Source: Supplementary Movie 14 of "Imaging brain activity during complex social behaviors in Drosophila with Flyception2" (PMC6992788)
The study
The authors track freely walking adult male Drosophila with mirrors and image brain neurons through a window in the head while the male is with a female.

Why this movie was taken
It records GABAergic mAL neurons in a male (R25E04-Gal4, UAS-GCaMP6s, UAS-myr-tdTomato) with a female in the arena, before copulation. Panels, left to right: arena view (blue dot male, red dot female; arena 44 x 40 mm); fly view, infrared, with three bright reflective beads on the male's head coverslip; tdTomato (red, calcium-independent), shown in grey; GCaMP6s (brighter when calcium rises), shown in grey; tdTomato with the GCaMP6s/tdTomato ratio in rainbow pseudocolour over the segmented neurons. Head views are rotated so the male faces the bottom. A red slashed-o marks frames excluded from quantification for image quality (motion, blur or a missing bead). Fluorescence was acquired at 50 Hz; playback timing is not stated, and no clock or scale bar is visible. The panel layout and symbols are taken from the sister movies' captions.

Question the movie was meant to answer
What does the mAL calcium signal do while the male and female are near each other, and how does it relate to their positions and behaviour?

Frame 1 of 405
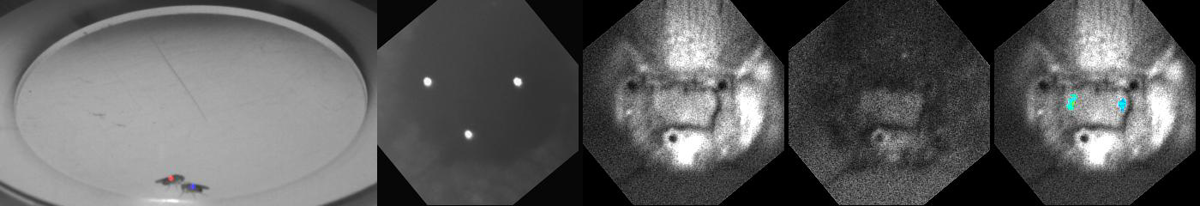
The mAL neurons are GABAergic interneurons in the male's brain that help decide whether he courts. Other work shows that they express Fruitless and are more numerous in males than in females. When foreleg taste neurons touch another fly, ascending pathways carry the pheromone signal to mAL and, for female cues, also to the courtship-promoting P1 neurons. mAL inhibits P1, so female contact can drive excitation and inhibition together, setting the strength of courtship, while male cues favour inhibition (PMC4695383).

Here GCaMP6s reports mAL calcium, and tdTomato provides a calcium-independent reference that helps correct for head movement and focus. The experiment asks whether mAL activity follows contact, proximity or courtship actions as the male moves freely.

The pair begins close together at the arena edge, nearly head to head, with the female's head beside the front right of the male's. Touch is possible, but a foreleg tap cannot be resolved. Two segmented mAL regions lie on either side of the midline within the head window. Their ratios sit in the low-to-middle range, assuming the usual rainbow order, and GCaMP6s is dim, so mAL shows no obvious strong activation. One side reads slightly higher, but a single noisy frame cannot establish asymmetry or a resting baseline. Proximity alone therefore does not coincide with a strong response at this moment.

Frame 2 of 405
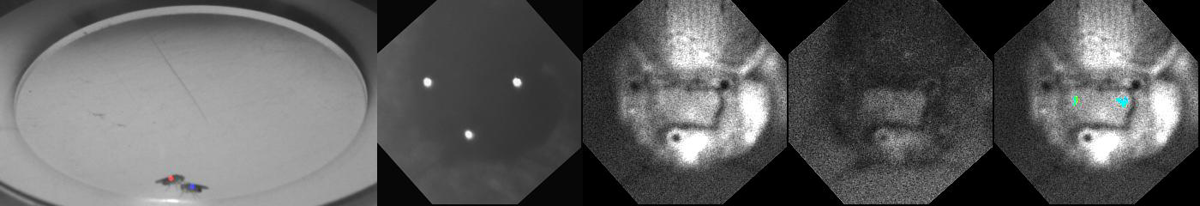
The mAL neurons show no detectable change in calcium as the male takes the start of a small step forward beside the female, who stays in place. GCaMP6s remains dim, and the ratio stays in the same low-to-middle range on both sides of the midline. The side that read slightly higher before still does, but two neighbouring noisy frames are not enough to show that one hemisphere's mAL is more active.

The segmented patches change outline, which probably reflects noise in separating dim neurons from the surrounding tissue rather than a change in which mAL cells are active. If these frames are close together in time, a steady ratio is also what GCaMP6s would give: it typically takes a hundred milliseconds or more to rise and longer to decay, so a taste-evoked burst that had only just begun could still be hidden.

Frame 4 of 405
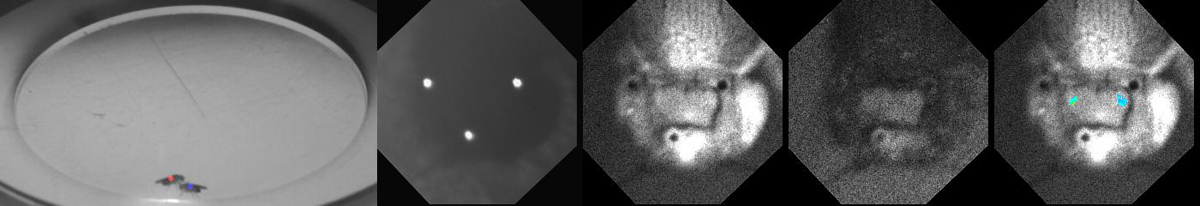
The mAL neurons still show no calcium response while the male walks a short way forward past the female's head, about a quarter of a millimetre in two frames. She does not move. GCaMP6s stays dim, and the ratio drifts at most slightly lower on both sides, no more than it flickers between neighbouring frames. One segmented patch shrinks and then regains its size while its ratio stays low. This supports the earlier reading that the outlines follow detection noise, since mAL cells would not drop out and return without a matching calcium change.

The same hemisphere has read higher throughout, so the offset now looks less like random noise. It still need not mean that side is more active: an uncorrected ratio also depends on how much of each reporter the cells express, their depth, and the background light from nearby tissue. Changes over time within each side are therefore the safer guide to activity. So far, stepping alongside the female is not accompanied by a detectable rise in mAL calcium, though a response this recent could still be too slow to show.

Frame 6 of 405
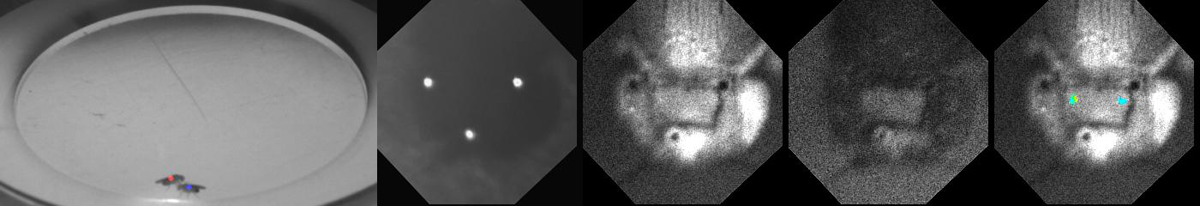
The mAL neurons still show no sustained calcium response as the male finishes his short step forward and comes to rest beside the female's head. In the hemisphere that has read higher throughout, the ratio jumps into the middle-to-upper range for one frame, then falls back to a mix of low and middle values. The opposite mAL region stays low, and GCaMP6s shows no matching brightening.

This jump is probably noise rather than a burst of firing. GCaMP6s releases calcium slowly, so a real transient would fade over hundreds of milliseconds to seconds; if these frames are close to the 50 Hz acquisition spacing, it could not rise and fall this fast. With so few dim pixels in each region, a small error in GCaMP6s, tdTomato or the segmented outline can swing the ratio widely. A contact-driven mAL response should instead build and persist over many frames, and none is seen yet.

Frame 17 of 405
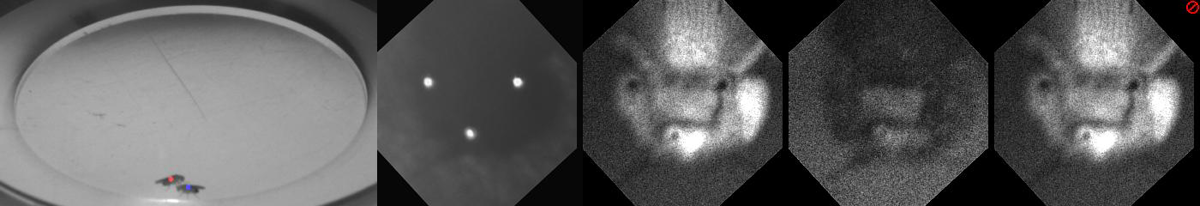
The mAL neurons show no detectable calcium rise as the male remains beside the female, both flies nearly stationary. Where the mAL regions can be measured, midway through this stretch and again shortly before its end, the ratio is in its earlier low-to-middle range, with the same hemisphere reading higher. GCaMP6s stays dim throughout, and the brief upward jump noted before has left no lasting elevation, which supports reading it as noise.

The other moments, including the current one, are excluded from quantification, so the missing ratio patches mean mAL was not measured, not that it fell silent. All three head beads are visible and tdTomato looks slightly softer, so the cause is probably slight head motion or defocus. If frames are near the 50 Hz spacing, these gaps last only about a tenth of a second; a strong burst within the earlier gap should have left GCaMP6s still elevated afterward, and it did not. A weak response, or one starting now, could still be missed.

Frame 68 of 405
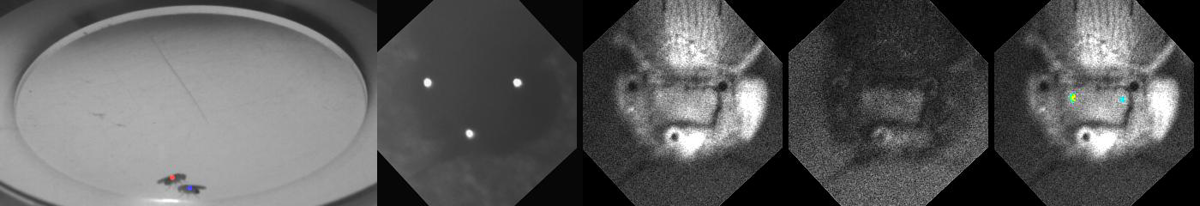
The mAL neurons show no clear calcium response while the female stays head to head with the nearly stationary male. Measurement is lost through the first part of this stretch, for about two-thirds of a second if frames are near the 50 Hz spacing. When the ratio returns, both sides are back in the low-to-middle range and GCaMP6s is still dim. The gap could hide a brief, weak transient, though a strong one would probably have left GCaMP6s elevated.

Head tissue sharpens in tdTomato as measurement resumes, supporting defocus as the cause. In the latest frame, the hemisphere that usually reads higher climbs into the middle-to-upper range, while the other stays low. This could be the start of a one-sided response, but GCaMP6s does not visibly brighten, and the earlier one-frame jump looked similar. Only persistence over following frames would make it convincing.

During the gap the female shifts slightly and lifts her front end, and a thin leg-like line lies between her and the male's head. Foreleg contact is therefore plausible here, but whose leg it is and whether it touches cannot be resolved.

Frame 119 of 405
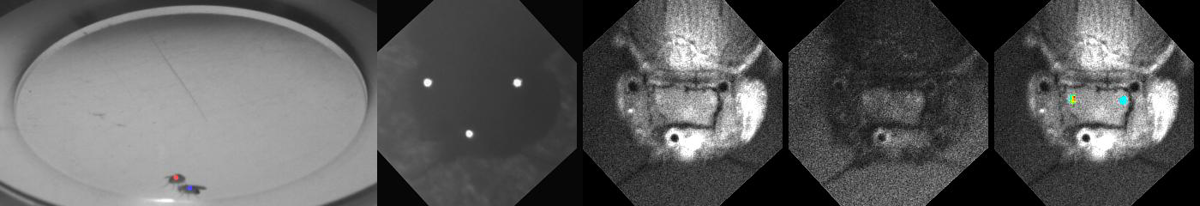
The mAL neurons of one hemisphere show a weak, noisy rise in ratio, while those on the other side stay low. The high reading at the start of this stretch lasts a single frame and falls back. From about a third of the way through, that side's ratio then averages higher, reaching the middle of the range, with single frames swinging between low-middle and middle-upper values.

This is not yet good evidence of firing. The step up comes just as the head tissue sharpens in tdTomato, and the mAL spots in GCaMP6s become slightly more distinct on both sides at that moment, then stay level. Better focus alone could produce much of this, because it separates small neurons from the glow around them.

The behaviour, however, does change. The female turns from facing the male to a more end-on posture, so her outline shortens by about a third, and she moves roughly half a millimetre farther alongside him on his right. He stays put. This brings more of her body beside him, but no foreleg tap is resolved.

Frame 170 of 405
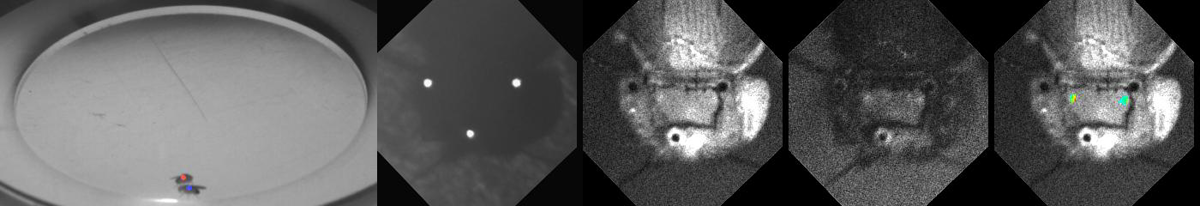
The mAL neurons now raise their calcium on both sides, strongly in one hemisphere and more weakly in the other. The active side's ratio averages near the middle of the range at first and reaches the upper range by the end. The opposite side edges up from low toward middle values over the same time. Although GCaMP6s is dim, its mAL spots brighten by about a quarter on both sides, while tdTomato changes by less than a tenth and the tissue between them hardly changes. If frames are near the 50 Hz spacing, the rise takes about three-quarters of a second, a natural pace for GCaMP6s. Focus is steady throughout, so it does not explain this.

The rise goes with the female's approach. She slides nearly a millimetre alongside the still male, on his right, which appears to be the more active hemisphere's side. Midway, a thin, straight limb lies across the back of his head from her side for two or three frames, hiding a bead and causing the brief exclusion; a thin segmented strand then stays beside the back corner of his head. The limb is probably hers. Calcium starts up slightly before it crosses and climbs fastest just after, so touch may add to the response but did not clearly start it.

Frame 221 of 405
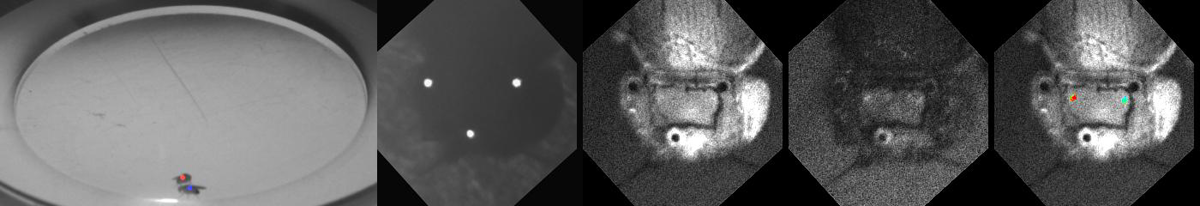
The mAL neurons of one hemisphere now hold a high calcium plateau, while those on the other side keep a smaller elevation. The active side's ratio stays in the upper range throughout, reaching nearly the whole region at times, and its GCaMP6s spot stays about a third brighter than before the rise. If frames are near the 50 Hz spacing, this lasts a full second, as GCaMP6s would report for repeated or sustained firing. No moment is excluded and tdTomato stays sharp, so motion or defocus is a weak explanation.

The opposite mAL region remains slightly above its earlier low values, then begins to sag. The response is therefore two-sided but unequal, at least as the ratio shows it.

The plateau coincides with the closest alignment of the pair. The female slides a little farther until she stands directly beside the still male, then starts to back off and turn more end-on. Thin leg-like lines bridge the narrow space between them in the arena view. Contact through legs is likely at this distance, and it could supply the pheromone input that drives mAL, but a foreleg tap is still not resolved.

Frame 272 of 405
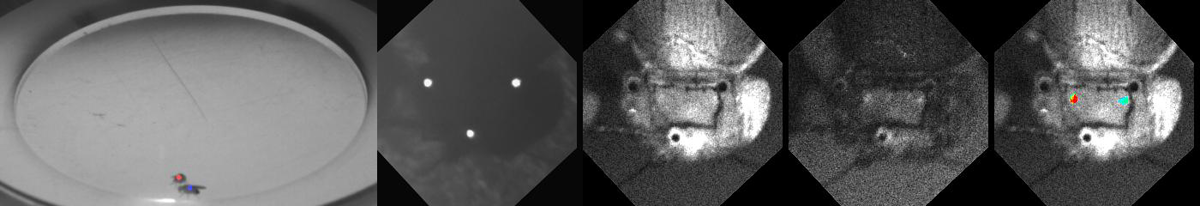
The mAL neurons on the active side stay elevated while a leg is drawn across the male's head, and those on the other side slip back toward their earlier low values. A thin limb with a beaded outline, like the segments of a fly's foot, comes in from the female's side at the back of the head. It crosses the head over the active mAL region, then works forward until it lies at the front edge. It hides first a rear bead and later the front bead, which accounts for the two losses of measurement. It probably belongs to the female, who stands on that side.

The active region reads as high after the first gap as before it, about a third of a second later if frames are near the 50 Hz spacing, with no step when the leg arrives or moves. Since the elevation came about a second earlier, this touch on the head did not start it, though it could help maintain it.

Meanwhile the female backs about half a millimetre along the male and turns until she is nearly end-on, and he does not move. The opposite side's small decline accompanies this retreat, but the active side does not follow it. A bright, blurred object, probably part of her, then appears at the edge of his head view on the active side.

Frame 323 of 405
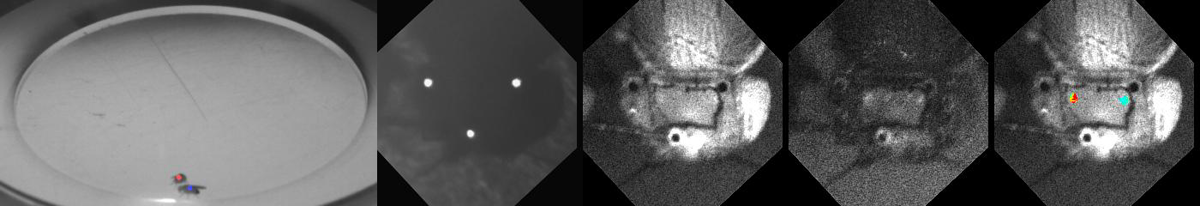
The mAL neurons on the active side hold their calcium elevation and edge it slightly higher, while those on the other side stay low in the ratio. The active region's ratio keeps averaging in the upper range; its fast swings are too brief for GCaMP6s and are probably noise. Its GCaMP6s spot, however, brightens by roughly another tenth over this second, with little change in tdTomato. The elevation has now lasted about three seconds if frames are near the 50 Hz spacing. GCaMP6s would decay within that time, so this needs continued or repeated firing.

GCaMP6s also shows a distinct spot on the opposite side that is still brighter than before the rise began. The difference between the sides is therefore one of degree, and background light or unequal tdTomato may exaggerate it in the ratio.

The male and female keep their positions, she nearly end-on at his right. The segmented leg stays resting against the front edge of his head, and the blurred object beside the active side also stays put. Sustained contact on that side is thus visible, but as her probable leg on his head, not as a foreleg tap that would let him taste her.

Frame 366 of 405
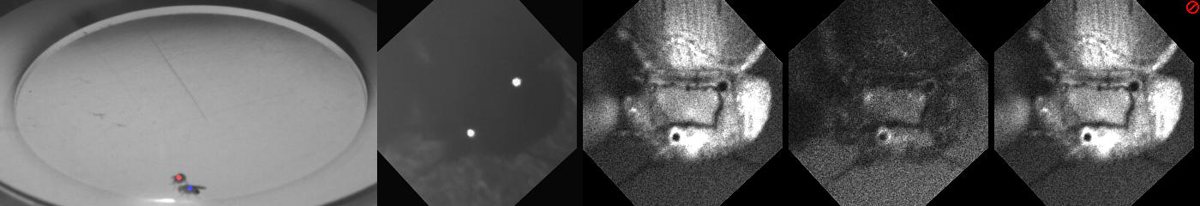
The mAL neurons on the active side hold their elevated calcium until measurement is lost, while those on the other side stay low-to-middle apart from brief upward flickers. The active region keeps a high core with a changing fringe of middle values, and its GCaMP6s spot stays level, so the plateau neither grows nor decays. If frames are near the 50 Hz spacing, this adds about eight-tenths of a second, which GCaMP6s would show if firing continued. A fainter but distinct GCaMP6s spot on the opposite side still leaves the size of the asymmetry uncertain.

The segmented leg rests against the front of the male's head through nearly all of this stretch. Then the blurred object beside the active side swells inward to the edge of the head, the leg begins to fade from view, and the bead there disappears. tdTomato keeps the rest of the head sharp, so occlusion or shadowing is a likelier cause of this exclusion than defocus. The object lies on the female's side and is several times broader than the leg, so it is probably part of her body or a leg held out of focus. Since the elevation came first, this approach cannot have started it. The pair otherwise barely moves.

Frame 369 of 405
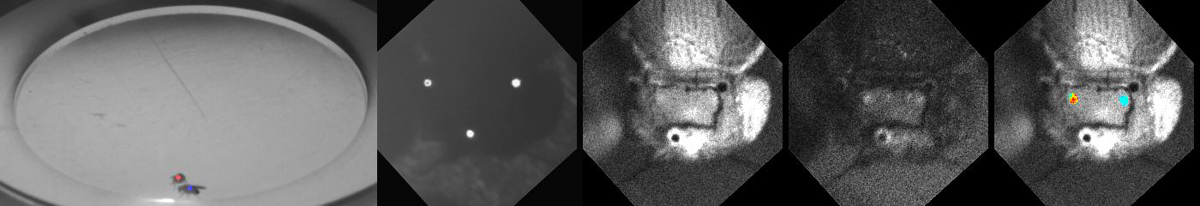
The mAL neurons on the active side come out of the measurement gap with calcium still high, while those on the other side remain low-to-middle. The active region again has a high core and a mixed fringe, like the plateau before the gap. At the likely 50 Hz spacing, only about 100 ms separates the measured moments, too short for GCaMP6s to show much decay, so this indicates continuity but is weak evidence that firing continued.

The leg that had rested on the front of the male's head swings forward off it, and the broad blurred object beside the active side slides forward along the head. The hidden bead returns faintly before regaining brightness. This supports occlusion as the cause of the exclusion. Both objects lie on the female's side, so they are more likely hers than a grooming stroke by the male, although neither can be traced to a body. mAL shows no added rise after this movement, although a response to it could still be too recent to see. Neither fly visibly changes position.

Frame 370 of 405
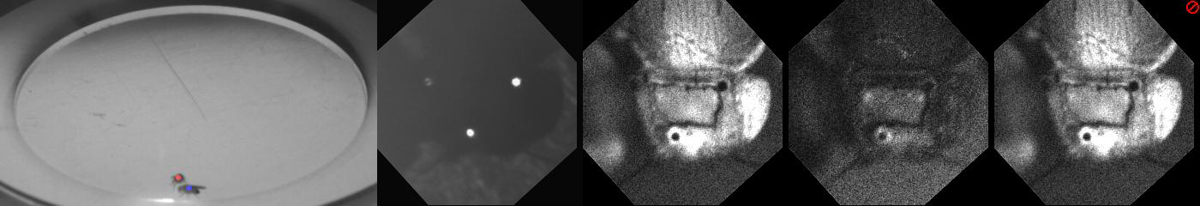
The mAL neurons drop out of measurement again just one frame after returning, so whether the active side still holds its high calcium is not reported here. If frames are near the 50 Hz spacing, only about 20 ms separates the two, too short for GCaMP6s to lose much signal, and its fluorescence at the active spot shows no obvious change. The missing ratios on both sides therefore say nothing about silencing.

The bead on the active side nearly vanishes while tdTomato keeps the head tissue sharp, again pointing to blocked or shadowed infrared light rather than defocus. The bright patch beside that side of the head shifts toward the front, and a second, fainter patch comes in behind it. The second loss so soon after the first therefore suggests that successive parts of one body or limb are passing the head, rather than a repeated stroke. Everything lies on the side where the female stands, so she is the likelier owner. Neither fly visibly changes position within this single frame.

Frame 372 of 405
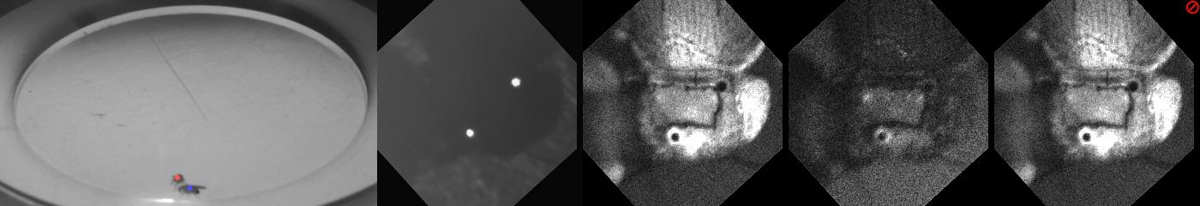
The mAL neurons remain unmeasured on both sides, so the ratio cannot show whether the active side's plateau continues. About 40 ms passes if frames are near the 50 Hz spacing, little time for GCaMP6s to decay, and the GCaMP6s spot on that side persists with no clear change.

The object beside that side of the head keeps moving: its bright front part slides steadily toward the male's front, while the second blurred patch is now clear behind it, toward the thorax. The nearby bead goes from barely visible to absent as tdTomato stays sharp, which again fits occlusion or shadowing. The female appears to be starting a small shift toward his front at the same time. The passing object is therefore probably part of her body or her legs sweeping past his head as she steps. A foreleg stroke over his own head would also move forward, but it would not explain why she shifts with it, and no return stroke is seen.

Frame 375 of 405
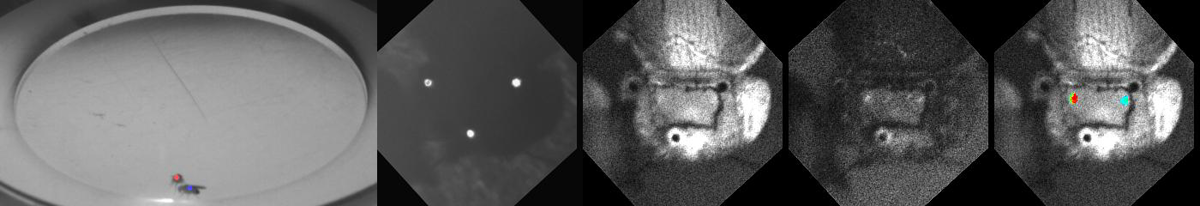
The mAL neurons on the active side come through this second gap with their calcium still elevated: the high core returns with a thin middle-value fringe, while the opposite mAL region reads low-to-middle. If frames are near the 50 Hz spacing, about 120 ms separates this from the last measured moment. GCaMP6s decays slowly enough to hold most of its signal that long, so the plateau is continuous but renewed firing is not proven. The movement beside the head has brought no detectable step in either hemisphere.

The object clears the head as measurement resumes. Its bright front part continues forward out of view, and the trailing patch slides forward and outward, uncovering the bead, which goes from absent to faint to bright. This again supports occlusion. The female is shifting forward and turning more fully end-on as this happens, so the sweep is probably her body and legs passing the male's head. He stays in place.

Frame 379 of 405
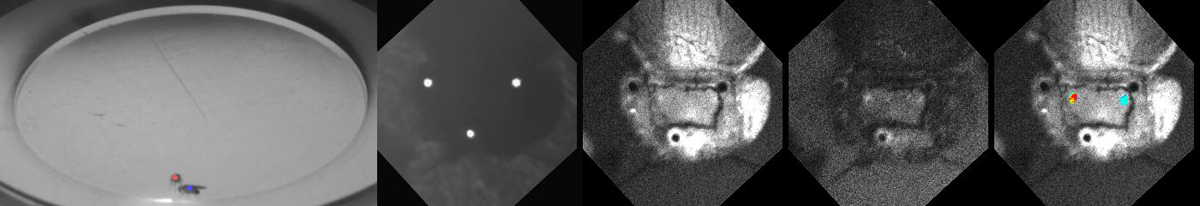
The mAL neurons on the active side keep their calcium elevated as the object beside the head moves away, while those on the opposite side stay low-to-middle. The high core briefly gives way to mostly middle values, then returns over the next two frames. At the likely 50 Hz spacing, that is too fast for GCaMP6s to decay and recover, so it is probably noise on the plateau. The GCaMP6s spot shows no clear step.

The trailing patch slides steadily forward and outward until it has almost left the view, and the nearby bead and a bright spot on the side of the head become clear. Because the ratio stays high, stray light from this object is a weaker explanation for the elevation. Only about 80 ms has passed, however, so slow decay could hide a drop in firing if the object had supplied touch. The female continues to step forward past the male's head and is now nearly end-on to the camera, moving at the same time and in the same direction as the patch. This makes the object most likely hers, and not a grooming stroke by the still male.

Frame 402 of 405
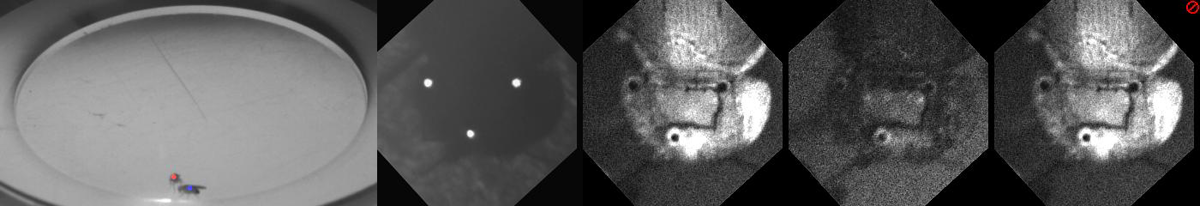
The mAL neurons on the active side hold their calcium plateau up to the last measured moment. A high core persists for nearly half a second (at the likely 50 Hz spacing) after the object leaves the head view, with no visible sag in the ratio or in GCaMP6s. GCaMP6s would probably have begun to fade by then if firing had stopped, so continued firing is likelier and that object is a weaker candidate for its cause.

The opposite mAL region stays low-to-middle, with brief upward flickers no larger than its earlier scatter, so renewed recruitment there is not shown.

In the last measured moments a long, straight limb swings in from the active side and lies diagonally across the neck and thorax, just behind the brain. Measurement stops as it blurs forward over that side of the head. A moving limb, rather than defocus, is therefore the likely cause of the final exclusion.

The female finishes stepping forward early in this stretch. After that the arena and infrared views repeat one image, so neither the pair's later posture nor the owner of this limb can be judged from them.

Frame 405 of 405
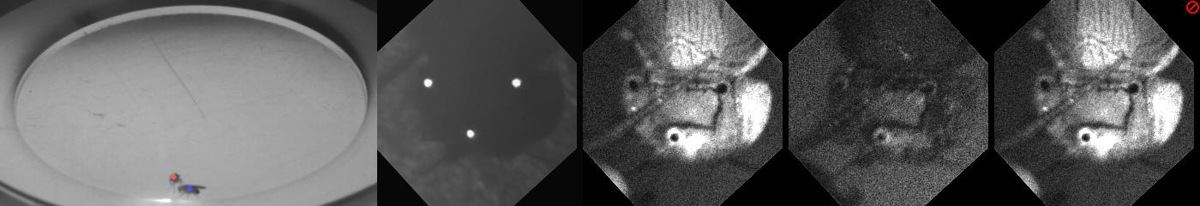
The mAL neurons remain unmeasured through the end of the movie, so the active side's plateau cannot be followed further. At the likely 50 Hz spacing this interval is only about 60 ms. The GCaMP6s spot on the active side fades to about half, but tdTomato there drops by a third as well, and the opposite spot and the midline tissue dim much less. Something is shading that side; this is not a calcium fall, which GCaMP6s could not show so quickly.

The cause is visible: the limb that had lain behind the brain now crosses the side of the male's head over the active mAL region and sharpens nearly in place, while a bright patch enters near his front. It comes from the side where the female was last seen, so it may be her leg reaching over him, though his own leg cannot be excluded.

The arena view still repeats an earlier image, so the pair's posture at this moment is unknown. The movie thus ends with a sustained mAL elevation, much stronger on one side, that began as the female drew alongside. Contact remains a plausible drive, but no foreleg tap was resolved.

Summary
MAL neurons are GABAergic brain cells. Other work shows that they receive pheromone signals from the forelegs and inhibit the P1 neurons that promote courtship (PMC4695383). Times assume the likely 50 Hz spacing, which makes the movie about 8 s long.

The male takes one short step (frames 1–6) and then stays put; the female does most of the moving. She starts head to head with him, turns (frames 78–112), slides more than a millimetre until she is directly beside him (frames 120–205), backs off while turning end-on (to about frame 260), and later steps forward past his head (frames 369–384).

mAL shows no sustained calcium rise in the measured moments up to about frame 80. A slight increase in one side's ratio then accompanies refocusing. The clear rise comes at about frames 130–170 (2.6–3.4 s), as she slides alongside. GCaMP6s spots brighten by about a quarter on both sides, but the ratio rises far more on one. That side holds a plateau to the last measured moment, frame 401 (8 s); the other settles back to a slightly raised level. The plateau's duration suggests continued or repeated firing.

Limbs, probably hers, cross his head at frames 144–146 and 224–264, and one rests on it to about frame 366. A last limb, of uncertain owner, shades the active side at the end.

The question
The movie answers this partly. mAL calcium rises as the female draws alongside the male (frames 130–170) and is high when she is closest (frames 195–205). Proximity alone is not enough: the pair is already within about a body length when the ratio is low (frames 1–80). Nor does the active side follow distance down: it stays high as she backs off (frames 205–260) and steps forward (frames 369–384). Leg contact on his head is probable, but it comes mostly after the rise begins. No foreleg tap, chase, wing extension or copulation attempt is resolved, so the signal cannot be tied to taste or courtship. Dim GCaMP6s, small regions, exclusions and a single pair limit confidence. There is no period with the flies far apart, and the arena view repeats one image from frame 385.

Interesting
1. One mAL side rises more than the other (from about frame 150), apparently the side next to the female. One-sided touch could do this; other work finds that some male mAL neurons form an ipsilateral neurite (PMC5861360). I am moderately sure the sides differ, but GCaMP6s itself brightens on both, so background and tdTomato probably exaggerate the difference. Touching one foreleg with a female abdomen while imaging both sides, then swapping legs, would test it.

2. The elevation outlasts the approach that accompanied its start by several seconds. Continued leg contact, volatile cues or a persistent internal state could maintain it. Confidence is moderate that it persists and low on cause. Close-up leg video, brief female presentation and removal, and silencing of pheromone-sensing neurons could separate these.

3. A limb on the male's head (frames 224–366) brings no clear step in mAL when it arrives or leaves, so mAL may not respond strongly to simple head touch. Yet the fastest rise follows a brief limb crossing at frames 144–146. Confidence is low because GCaMP6s is slow and calcium was already rising. Touching the head with a clean and a pheromone-coated probe would help.

